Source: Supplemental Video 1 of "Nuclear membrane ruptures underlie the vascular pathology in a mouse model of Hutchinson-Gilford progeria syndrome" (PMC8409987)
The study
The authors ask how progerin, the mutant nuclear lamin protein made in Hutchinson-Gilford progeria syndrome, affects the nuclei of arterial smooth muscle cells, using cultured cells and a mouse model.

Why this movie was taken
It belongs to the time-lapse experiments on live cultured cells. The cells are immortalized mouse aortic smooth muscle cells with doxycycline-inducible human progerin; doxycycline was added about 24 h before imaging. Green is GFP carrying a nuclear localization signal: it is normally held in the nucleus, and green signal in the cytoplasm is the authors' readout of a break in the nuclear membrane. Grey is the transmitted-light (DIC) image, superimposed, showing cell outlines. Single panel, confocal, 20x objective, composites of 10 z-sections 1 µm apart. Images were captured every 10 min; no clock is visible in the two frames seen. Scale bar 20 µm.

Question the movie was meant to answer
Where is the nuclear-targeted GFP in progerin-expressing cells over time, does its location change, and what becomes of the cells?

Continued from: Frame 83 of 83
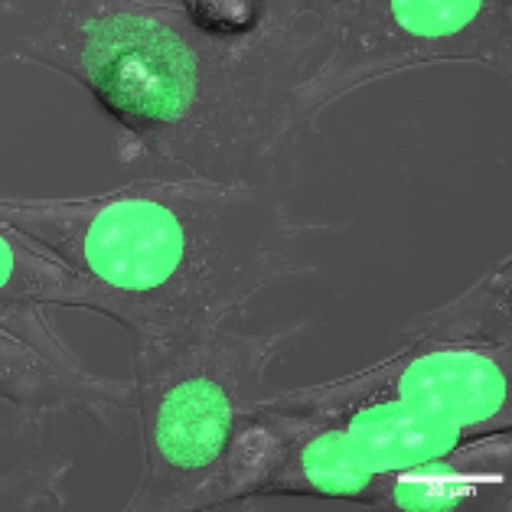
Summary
Importins concentrate NLS-GFP in the nucleus, and a sealed nuclear envelope keeps it there. In these progerin-induced smooth muscle cells, that barrier fails repeatedly in one cell while most neighbours maintain it. The cell is already leaking at the start. Over about 11 h it goes through roughly a dozen leaks, the thirteenth faint. The cytoplasm usually fills within 10–20 min and clears over 20–40 min, fitting resealing followed by re-import. A nuclear bleb, seen within 30 min, outlasts these repairs and slowly grows, suggesting a lasting lamina weakness. At about 11 h the cell rounds up, becomes three-lobed by 11.5 h (frame 70), blebs, and loses its GFP by about 12.5 h, fitting apoptosis with secondary necrosis.

A second cell leaks repeatedly from about 4.3 h, with a possible faint leak at 3.2 h, rounds at about 7.5 h and probably dies, losing its GFP by about 10.2 h. One or two cells below leak briefly, at about 8.3 h and 10.3 h. Two neighbours apparently divide and restore nuclear GFP. Another neighbour probably leaks and recovers at about 11.8 h and is leaking again at the end (13.7 h).

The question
The movie answers this partly. It clearly shows that NLS-GFP location changes: the reporter is cytoplasmic in frame 1, mostly nuclear by frame 5, and cytoplasmic again in frames 17, 28 and 44, with recoveries between (frames 16 and 39). Most neighbours keep it nuclear. Fates differ: the main cell survives many leaks, then dies (frames 67–77), a second leaking cell probably dies (frames 46–62), and others leak briefly without dying in view (frames 51, 63 and 72). Non-leaking cells mostly migrate or divide normally.

The holes themselves are never seen, so rupture and repair are inferred from GFP. Few cells, no progerin-free control in view and no death marker mean the movie cannot show that progerin caused rupture or that rupture caused death.

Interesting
1. The bleb persists through repeated resealing and widens from about 4–6 to 9–10 µm, while the main nuclear body stays near 12–13 µm. Membrane repair may leave a lamina gap that yields again. Persistence and growth are clear; its being the rupture site is a guess. Tagged lamin B1 and BAF or CHMP4B would show whether repair factors gather there each time.

2. Leaks recur without a consistent link to cell shape: some begin while the cell is spread, and compaction or crowding often causes none. Local force or incomplete repair may set the timing. Confidence is moderate, because 10-min sampling blurs the order. Faster imaging with an actin label, traction measurements, and myosin or LINC-complex inhibition would test this.

3. One neighbour's nucleus meets two dead remnants in turn and dims near each: it loses nearly half its reporter beside the second cell's remnant (frame 72) and recovers by frame 74, then dims again while overlying the main cell's remnant (frames 82–83). Smooth muscle cells may engulf dead neighbours, and the cargo might strain their envelopes. The dimming and the proximity are clear; engulfment and strain are speculative. A neighbour membrane dye, a pH-sensitive label on dying cells and z-resolved imaging would distinguish engulfment from stacking.

